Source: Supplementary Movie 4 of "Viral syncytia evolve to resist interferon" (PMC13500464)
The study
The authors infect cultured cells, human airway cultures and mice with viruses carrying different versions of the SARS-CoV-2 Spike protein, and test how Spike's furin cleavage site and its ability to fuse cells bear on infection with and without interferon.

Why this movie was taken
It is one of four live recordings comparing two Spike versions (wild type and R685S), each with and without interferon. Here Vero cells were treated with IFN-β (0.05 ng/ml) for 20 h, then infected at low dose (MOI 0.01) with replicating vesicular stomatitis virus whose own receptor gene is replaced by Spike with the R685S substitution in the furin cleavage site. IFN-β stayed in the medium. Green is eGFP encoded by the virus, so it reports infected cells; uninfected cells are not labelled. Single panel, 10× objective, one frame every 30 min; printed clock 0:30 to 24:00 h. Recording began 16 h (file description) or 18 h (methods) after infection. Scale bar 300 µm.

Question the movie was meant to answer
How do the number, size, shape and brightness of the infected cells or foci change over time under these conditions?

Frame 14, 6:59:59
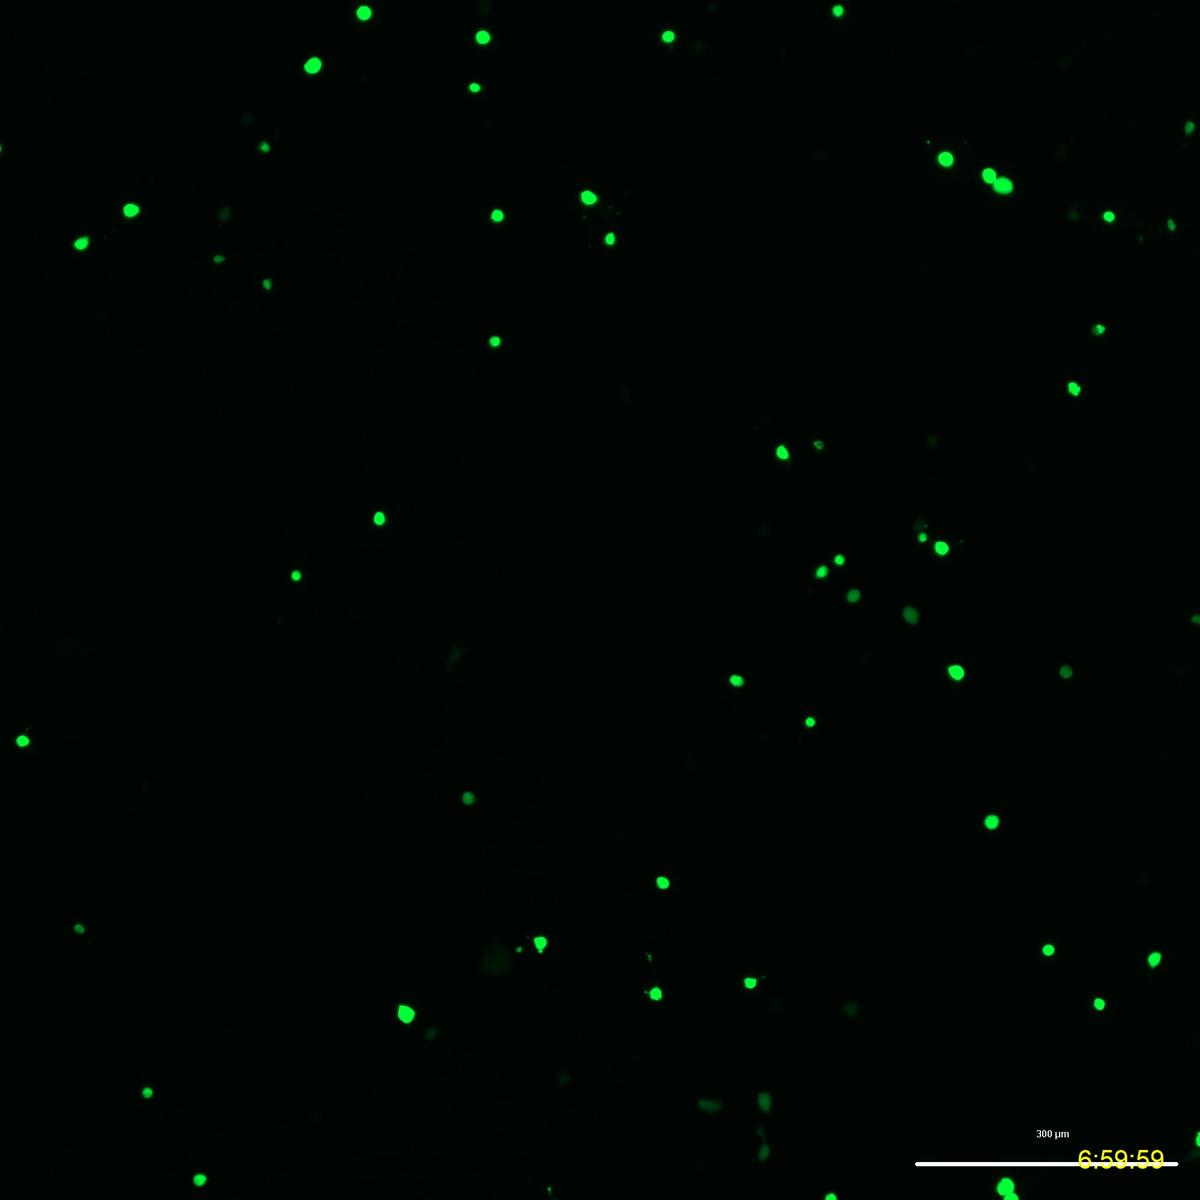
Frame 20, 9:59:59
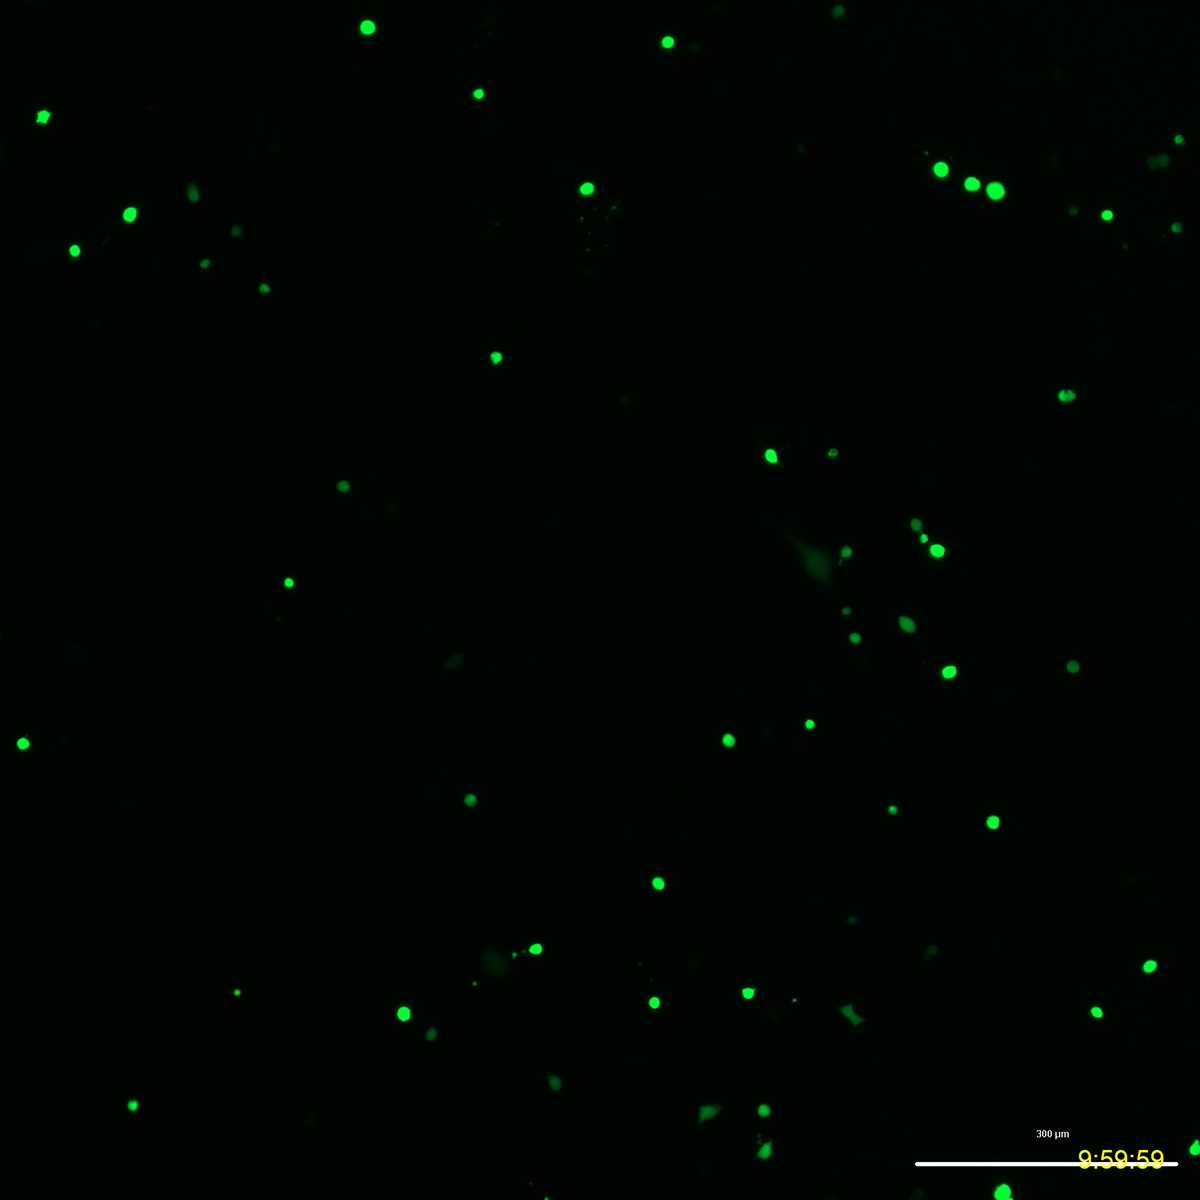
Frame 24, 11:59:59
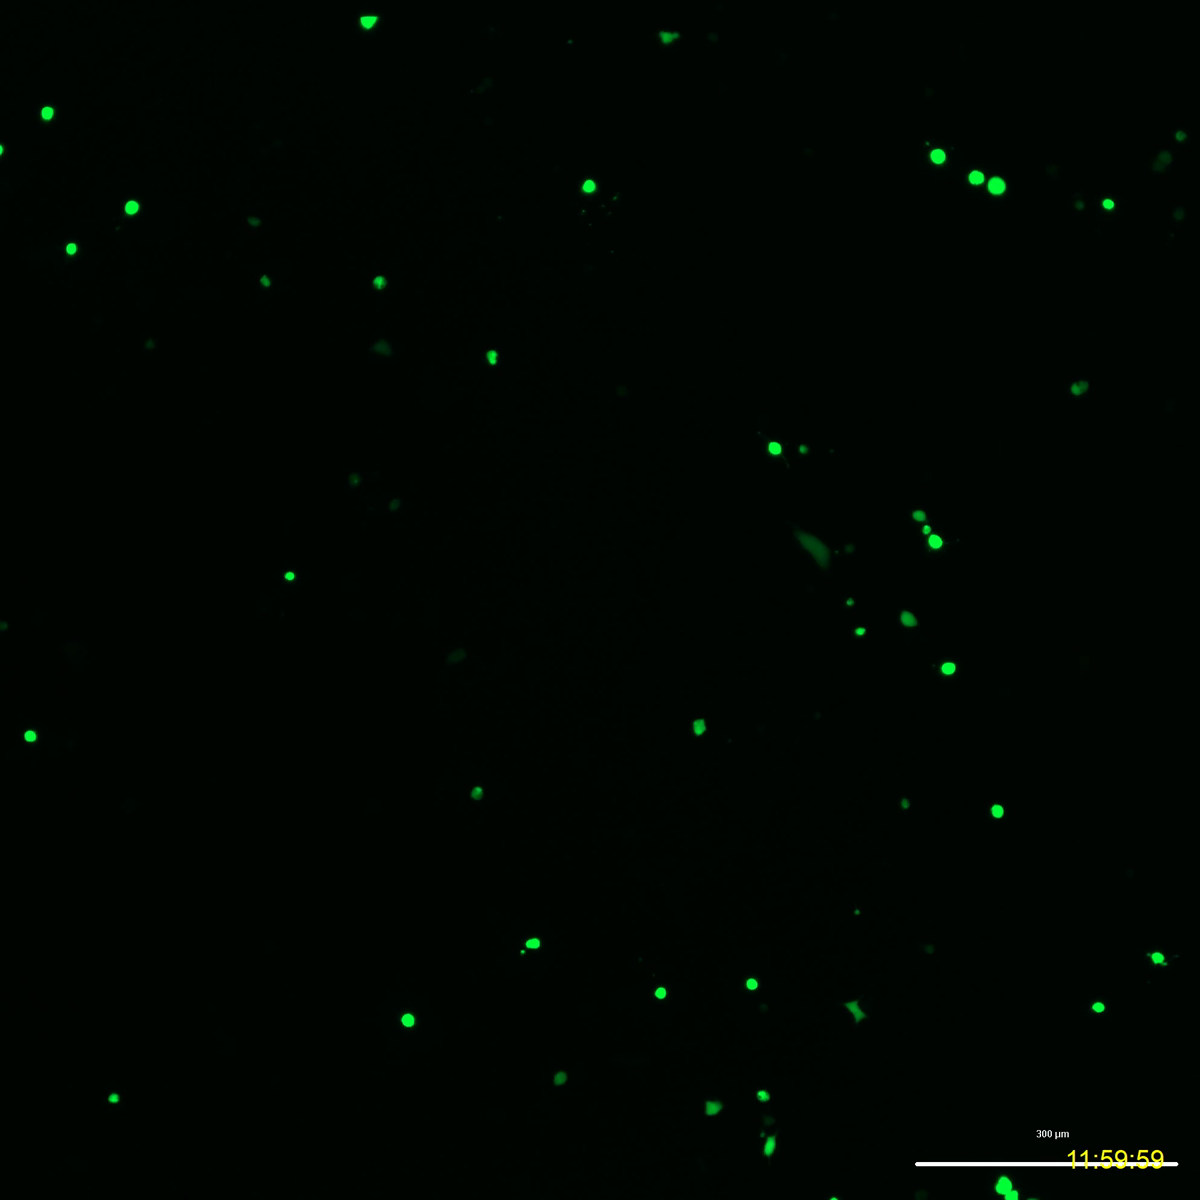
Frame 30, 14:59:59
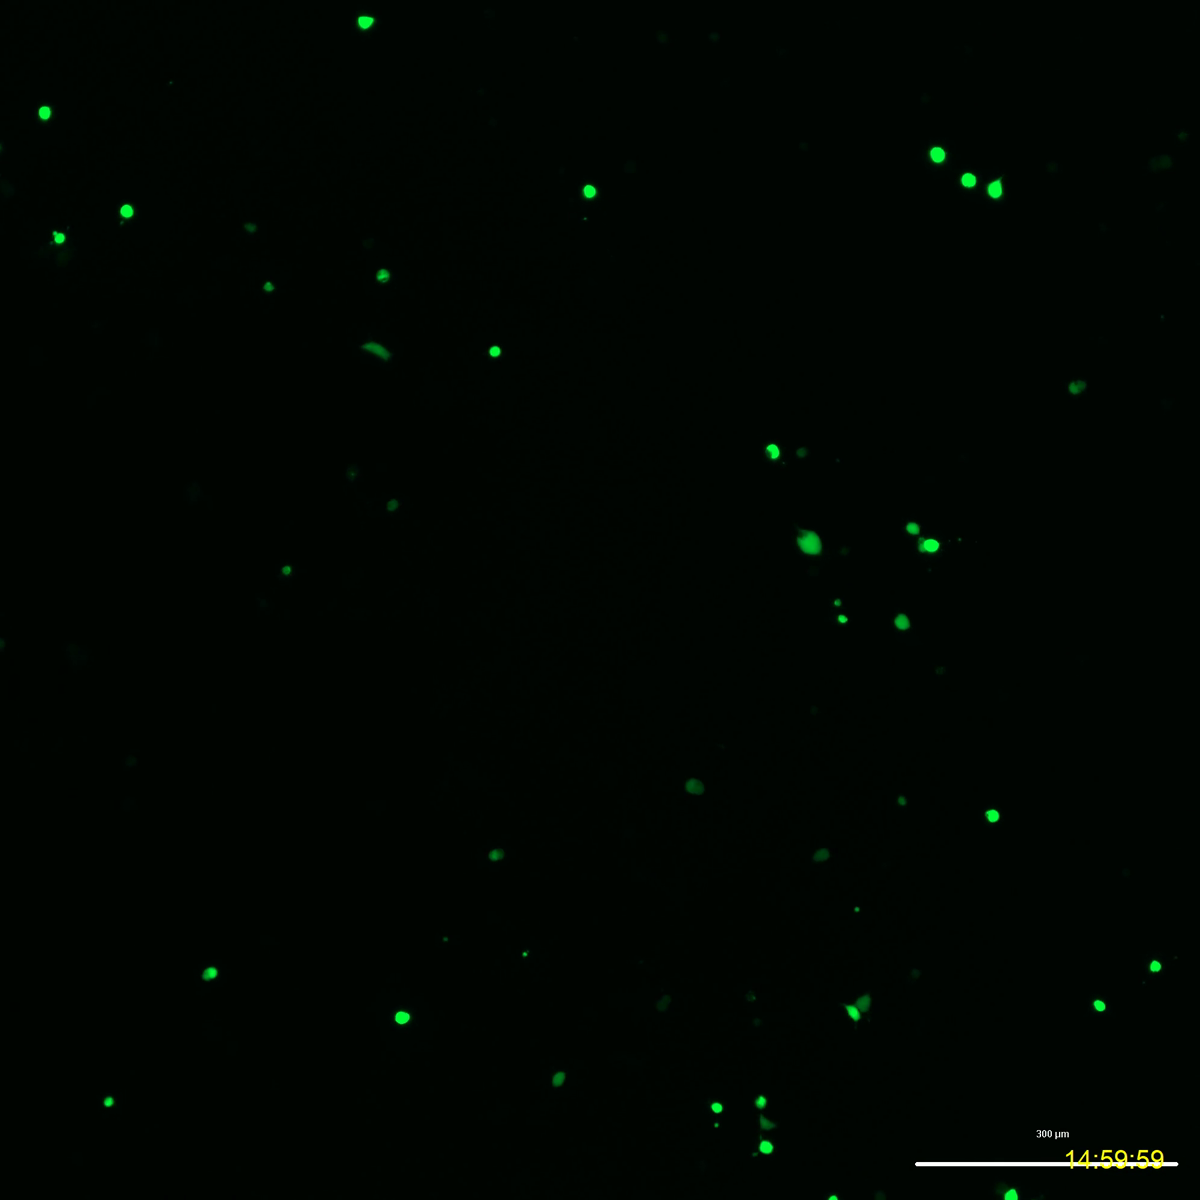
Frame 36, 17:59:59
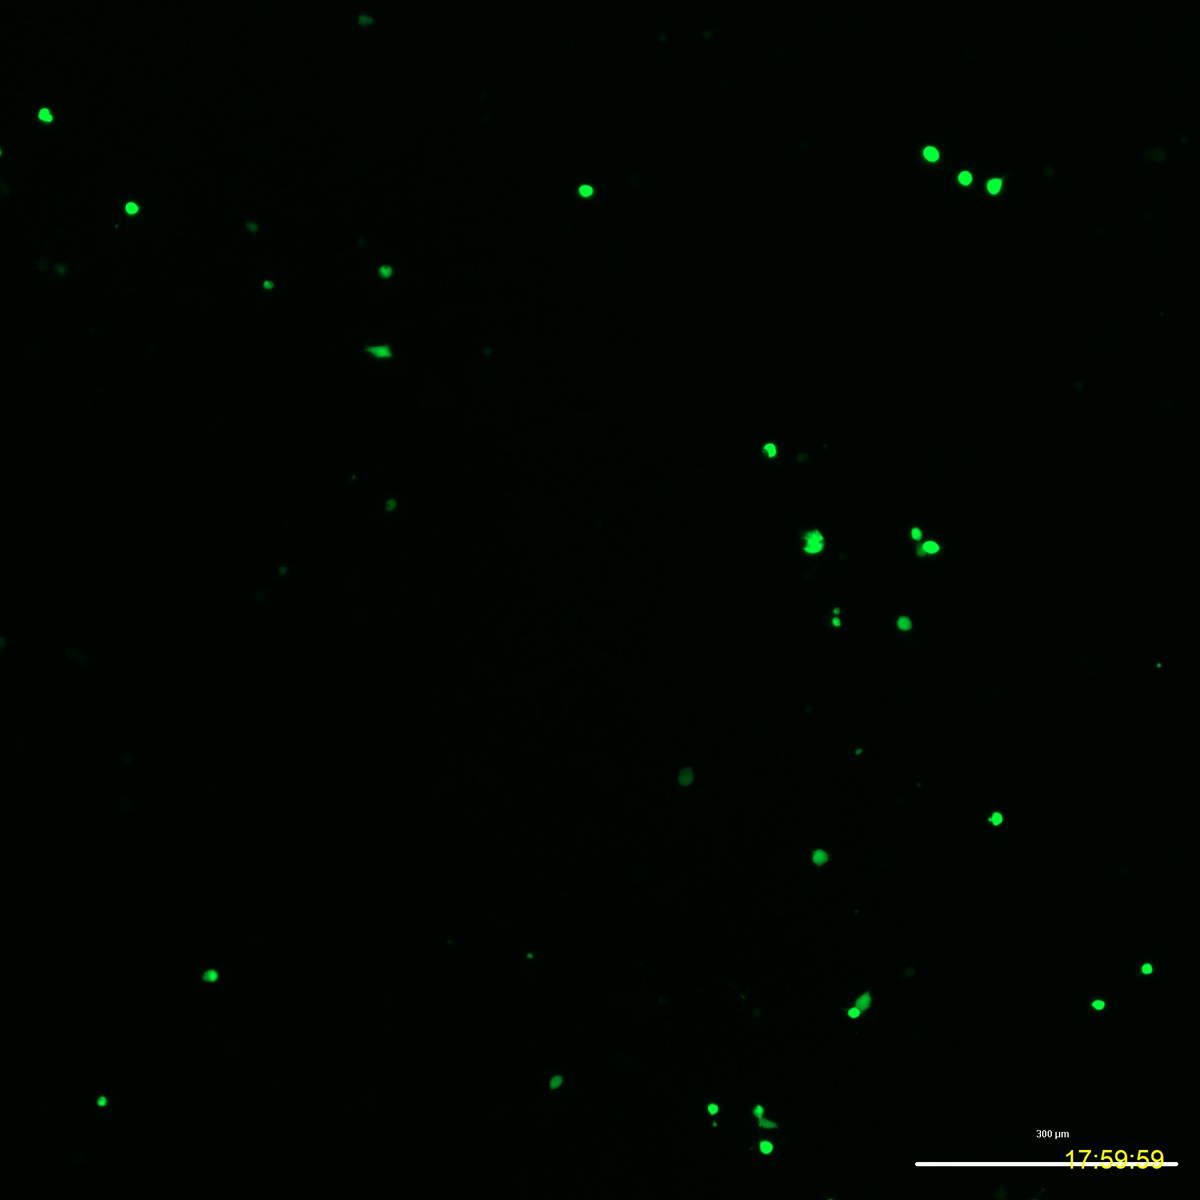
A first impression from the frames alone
A neighbour acquires a dying cell's eGFP in one step, then shows its own rising expression. Seen: between 9:00 and 9:30 a compact bright cell shrinks to a small remnant while a large, faint, tapered cell appears against it. Earlier measurement put about nine-tenths of the lost eGFP in the tapered cell plus remnant. The tapered cell later contracts and brightens strongly (12:00-17:00), with no comparable donor, so it probably expresses virus itself. Inference: the dying cell may have passed cytoplasm, and perhaps active viral ribonucleoprotein, to its neighbour by limited fusion or engulfment. That would be a contact route around IFN-β entry restriction that survives the loss of furin cleavage. The round cell re-spreading is the main alternative.

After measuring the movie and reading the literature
A round infected cell's glow fills its neighbour
In one event, in interferon-treated cells carrying a poorly fusing virus, a small bright infected cell vanished within an hour as a large tapered cell, dark half an hour earlier, lit up with the same total green label and later became more than three times brighter; the two cells most likely fused, but this could not be tested.

What could not be tested comes first. There is no nuclear label, membrane label or fast imaging, so whether the round and tapered cells are two cells or one is undecided. All mechanism below is inference, and it concerns one event.

What is seen is solid. Between 9:00 and 9:30 a steady, round infected cell (A) shrinks to a dot while a tapered cell (T), invisible half an hour before, lights up against it. A held 22.7k units; T plus remnant held 22.9k; by 10:00 T alone held 23.7k. Saturation makes the match approximate. The 14 other newly visible cells all began at 5.0k or less, and the fastest took about 3 h to reach this level.

T stayed nearly flat for two hours, then climbed to 87k. A second neighbour, B, emptied at frames 19-24, which the first reader missed. B lost ~18k and T gained ~5k, so most of B's label disappeared, and B cannot explain the later gain of ~58k. That gain is new synthesis; whether virus from A or an earlier silent infection of T drove it is unknown.

I favour whole-cell fusion (about 60%). T has its own broad body about 32 µm from A's remnant, with a dimmer zone between, and smooth label, which argues against engulfment. Re-spreading of A (about 30%) also conserves label; it would have to be unusually fast and displaced, and a search that does detect T found no other case in 760 isolated compact cell-frames.

I then viewed all 47 hits of that search. A compact cell replaced by a large dimmer one occurred in 1/1 hits here, 2/6 in Movie 2, 4/28 in Movie 1 and 0/12 in Movie 3. Per cell-frame, wild-type Spike exceeds R685S (6/2,243 v 1/3,308, p = 0.02), but with interferon alone the difference disappears (2/330 v 1/760, p = 0.22). One Movie 1 case looks like re-spreading. Some wild-type recipients never brightened, so acquiring label does not reliably start expression.

The source paper calls R685S foci under interferon single cells, yet reports few, small R685S syncytia with or without it. Its supplement shows about 0-1 per field, and its size threshold would probably miss a two-cell fusion. The supplementary figures opened do not show this event; main figures could not be viewed. Two other papers report no syncytia from furin-site mutants. This is one possible example of residual fusion, a known kind. 'Dying' and 'limited' transfer are not supported.

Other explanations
1. Re-spreading of A, about 30%. For: equal total, no corpse, the look-alike in Movie 1. Against: A had been compact for hours, and would have to spread ~97 µm within 30 min with its thick part away from its old place; no other such change in 760 cell-frames here. An earlier linking search that found none does not count, because it also missed T.
2. Engulfment of A, about 4%. Against: smooth label, no lasting bright inclusion, near-complete conservation.
3. T infected independently, with A lost by coincidence, about 3%. Against: 14 of 14 other new cells began at 5.0k or less; 1 of 79 abrupt losses had a large new neighbour. A silent prior infection of T could still explain the LATER rise after any kind of join; untested.
4. Lysis of A with uptake by T, about 2%. B lost ~18k and T gained ~5k.
5. Focus, drift or splice, about 1%. Neighbours unchanged, shift below 1 px.

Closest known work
Nearest, opened: PMC13500464 (the source). Same: cells, virus, IFN; few, small R685S syncytia; recipient-driven expression after wild-type fusion. Left as new: one followed R685S + IFN event, with label total kept and later brightening.
PMC12691665 (opened, passages): VSV with a furin-site-deleted Spike, stated unable to induce syncytia. Differs: different mutation; no interferon passage found.
PMC7861537 (opened, passages): furin loss reduces but does not prevent fusion; mutating the multibasic site completely prevents syncytia. Differs: fusion assay between labelled donor and acceptor cells, no interferon in the passages read.
PMC9262386 (abstract only): macrophages engulf SARS-CoV-2-infected dying cells; other cell type.
PMC4431828 (abstract only): diffuse GFP and protein transfer from varicella-zoster-infected cells to axons; other virus and route.

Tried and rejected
- First cross-movie search returned nothing; rewritten.
- Fixed mask for early signal in T was contaminated by other cells and an ~8 px shift in early frames; darkness rests on high-gain views.
- Linking search for re-spreading missed T, so its negative result is withdrawn.
- Raw hit rates 34/2,243 v 13/3,308 withdrawn: most hits were cells already brightening, moving neighbours or transient objects.
- Movie 3 one-frame large disc and Movie 2 one-frame disc: not transfers.
- Splitting of the cell at (852,595), frames 17-18, looks like fragmentation.
- 'No comparable donor': wrong for frames 19-24, where B emptied, but B cannot explain the later rise.
- Automatic tracks in a check lose T after frame 21 and jump between objects in crowded Movie 1 fields; T's values come from a check.

